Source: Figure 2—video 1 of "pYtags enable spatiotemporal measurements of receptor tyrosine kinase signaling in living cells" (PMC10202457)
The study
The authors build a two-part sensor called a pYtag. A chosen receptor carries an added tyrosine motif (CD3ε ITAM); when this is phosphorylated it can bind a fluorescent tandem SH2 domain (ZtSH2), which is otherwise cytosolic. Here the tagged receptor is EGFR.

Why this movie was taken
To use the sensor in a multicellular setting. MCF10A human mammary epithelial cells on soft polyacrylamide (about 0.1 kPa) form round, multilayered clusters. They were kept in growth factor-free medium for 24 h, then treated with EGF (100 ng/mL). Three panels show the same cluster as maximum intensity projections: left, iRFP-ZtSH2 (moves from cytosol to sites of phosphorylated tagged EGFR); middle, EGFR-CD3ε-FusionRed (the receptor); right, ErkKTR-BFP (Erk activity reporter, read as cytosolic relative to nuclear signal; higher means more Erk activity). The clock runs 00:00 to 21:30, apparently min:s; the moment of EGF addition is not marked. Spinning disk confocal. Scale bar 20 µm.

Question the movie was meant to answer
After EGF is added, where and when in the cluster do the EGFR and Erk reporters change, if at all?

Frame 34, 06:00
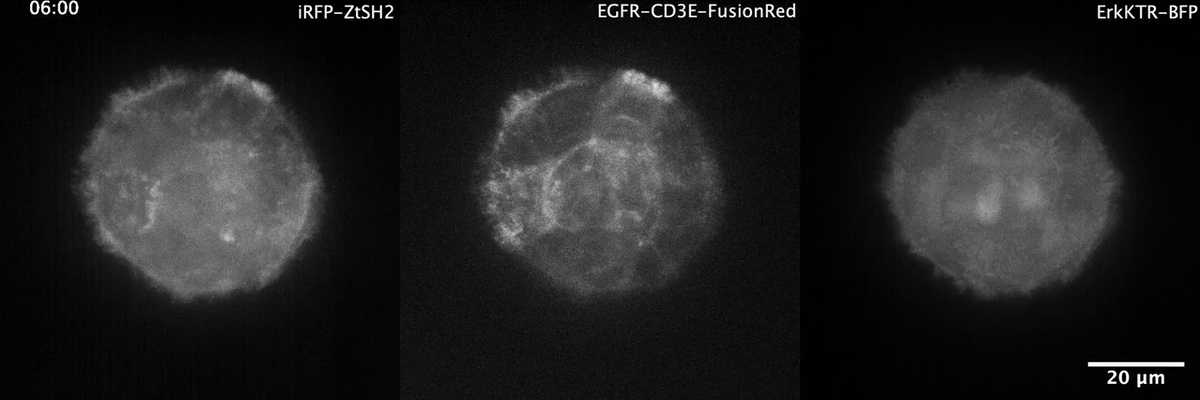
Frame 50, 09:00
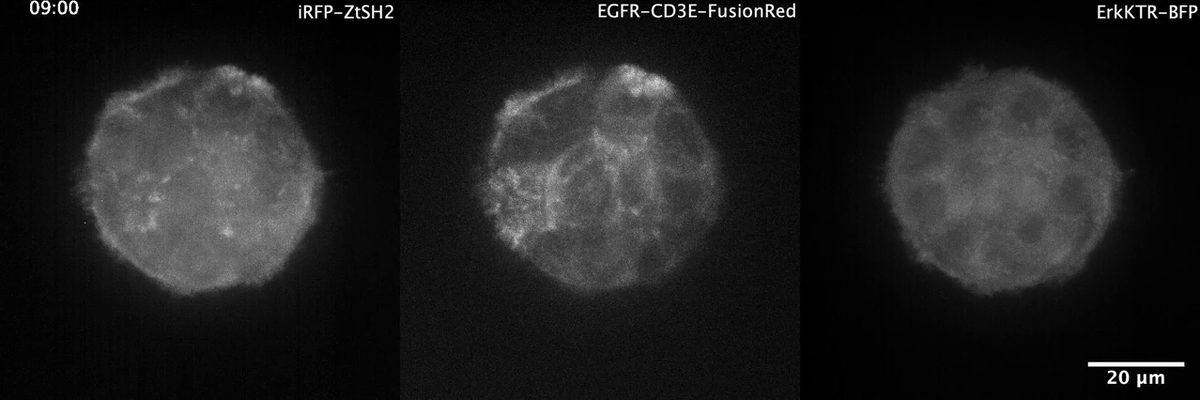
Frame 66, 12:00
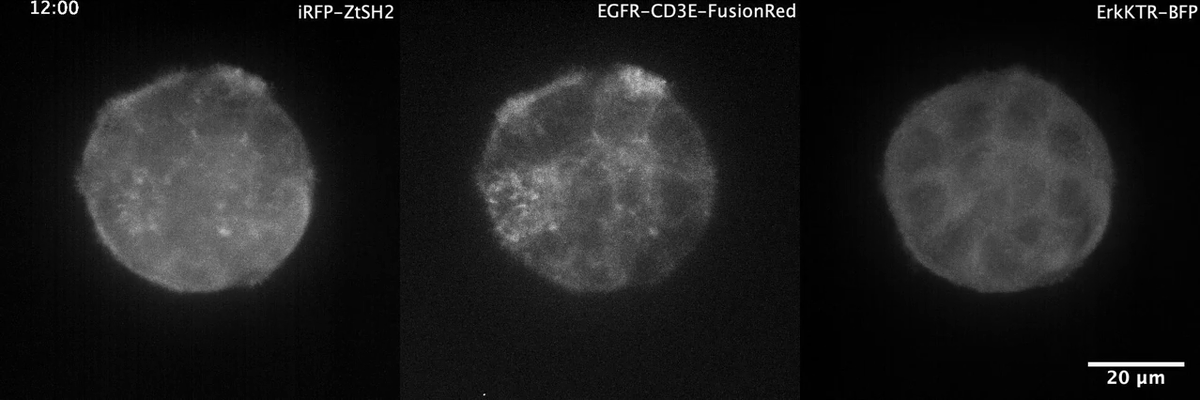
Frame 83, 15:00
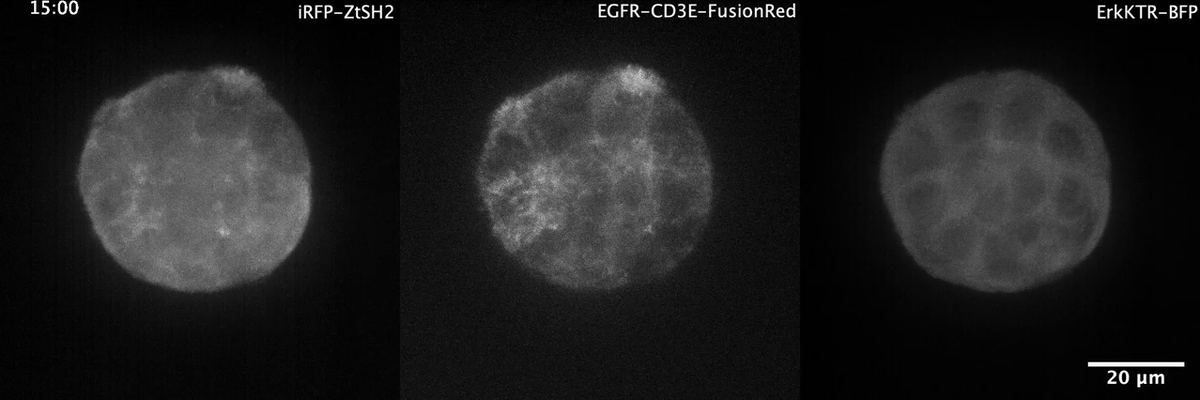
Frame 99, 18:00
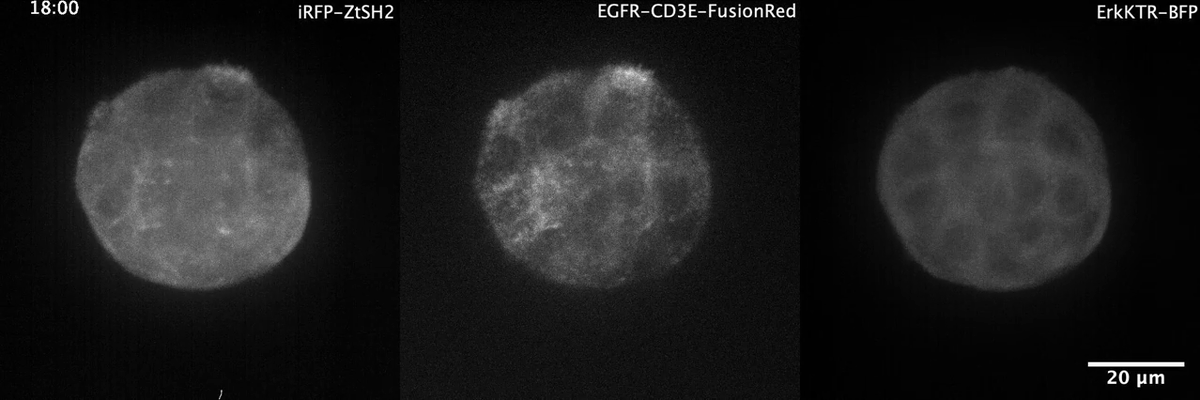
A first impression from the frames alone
Deep receptor activity starts as spots at multicellular corners, not along whole contact faces. Seen: inside the cluster beneath the top cell, ZtSH2 appears as two small, stationary spots at corners where several EGFR-CD3ε outlines meet. A line along one neighbouring contact follows minutes later, while most receptor-rich two-cell faces stay unmarked. Established: in epithelia, points where three cells meet can be weak spots for passage of macromolecules. Inference: EGF may enter the cluster at such corners and spread along contacts from there, so access would be patterned by vertices and not only by depth. The spots could instead be endosomes, or corners seen end-on where projected membrane adds up.

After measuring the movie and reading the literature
Two deep corner spots, probably not entry points
In one cell cluster, two bright dots of EGF-receptor activity do appear at deep, receptor-rich corners after about 8-9 minutes, but contact lines elsewhere light up earlier or at the same time, so the dots more likely mark where the inward wave the authors already describe arrives than where EGF gets in.

The question is whether EGF reaches the inside of a mammary cell cluster through corners where several cells meet. If so, receptor activity should appear at corners before neighbouring contacts, and corners should be more active for the receptor they hold. Labelled EGF, single sections and a vertex marker would decide it; none is available here.

Two stationary ZtSH2 spots are real. They become clear at 8.5-9 min at the inner corners of one top cell, on receptor maxima, and fade after about 16 min. The contact right of centre strengthens later, as first described.

Corners are not where contact activity starts. A line beside the left receptor-rich cell is marked from 2-3 min, and a two-cell arc by 7.5 min, before or with the spots. The depth of the first line is unknown in a projection. On both sides of the top cell the outer edge responds at 1-2 min and the corner at 8-9.5 min. The order between them fits inward spread on 2 of 2 sides, yet the middle depths do not exceed the null, and jittering the tracks can lose the order. I therefore treat continuous spread along the faces as suggestive.

Corners as a class show no consistent extra activity per receptor. Counts were 7/24 vertices against 8/61 face points, 3/21 against 7/64, 6/25 against 16/63, and finally 11/25 against 9/59. The last window favours vertices, though it is late and the count is not corrected for receptor, which is higher at vertices. The two named spots are bright for their receptor, about the 99th percentile, and at the left one ZtSH2 per receptor rises strongly. These points go against a purely geometric account. They show late activity at corners, not entry there.

The paper already reports the main event: ZtSH2 at the medium-facing membrane, then lateral membranes, in an inward wave. Its Figure 2G plots apparently this same top cell, flat across the sides at 6 min and peaked on both at 11 min. Interior cells there reach half-maximum at a median of about 4.5 min after EGF, before clear spots. The group earlier found labelled EGF absent from contacts on soft gels. Macromolecule passage at tricellular contacts is discussed elsewhere.

Endosomes at the corners remain possible. The other movies opened are flat cultures and cannot test repetition. The spots are seen; the cause and EGF's route are untested. I judge late arrival of the reported wave most likely, about 0.7, and vertex entry unsupported by this one cluster.

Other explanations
1. EGF enters at multicellular corners and spreads from there. For: both spots outshine neighbouring faces and the receptor fit; the late vertex count is higher (11/25 v 9/59). Against: a line from 2-3 min and an arc at 7.5 min; no consistent vertex excess in the three earlier windows, when entry should matter most; interior cells in the paper are half-maximal at a median of about 4.5 min after EGF, near 5.5 min on this clock, before clear spots. Vertices running along z cannot be excluded. About 0.08.
2. Stationary early endosomes near the corners. For: EEA1- and ZtSH2-positive endosomes occur in NIH3T3 and HEK293T; the left cell turns punctate. Against: both spots stay on outline corners for 6 min or more, with short tails along outlines. No endosome marker here. About 0.15.
3. Geometry alone: cluster shift or membrane overlap brings receptor and ZtSH2 together. For: receptor contrast at the right corner rises from 17 to 33 with ZtSH2. Against: the left corner had strong receptor throughout. About 0.05.
4. Noise or debris. Against: weak before EGF, present in successive volumes. About 0.02.

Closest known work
Nearest: PMC10202457 (source, opened): same inward wave and late lateral recruitment; no vertex analysis. What is left as new is only two bright corners in one cluster. PMC8756379 (opened, passages): MCF10A on soft gels, labelled EGF absent from cell-cell contacts; no vertex entry in the passages read. PMC6456171 (opened, passages): model with a leak through tricellular pores; no EGF. PMC12505278 (opened, passages): tricellulin/angulin-1 and the macromolecule barrier; no receptor signalling. PMC9269875 and PMC13741950 (abstract only): yolk proteins pass opened tricellular junctions or channels in insect follicles, a precedent for vertex entry in another tissue.

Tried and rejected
Depth order as proof of inward spread: rho 0.96 on both sides, but middle depths are below the null's 95th percentile and jitter weakens it; kept only as suggestive. Vertex enrichment: none consistent per receptor, but the raw count in the last window favours vertices. Fixed line paths for side and base faces: weak because outlines move and cytosol is bright. ErkKTR timing of central nuclei: automatic half-times unreliable from overlap, some detections were text or the scale bar; no weight. Cytosolic ZtSH2 in the central-top region falls slowly from 132 to 101, confounded by bleaching and overlap.

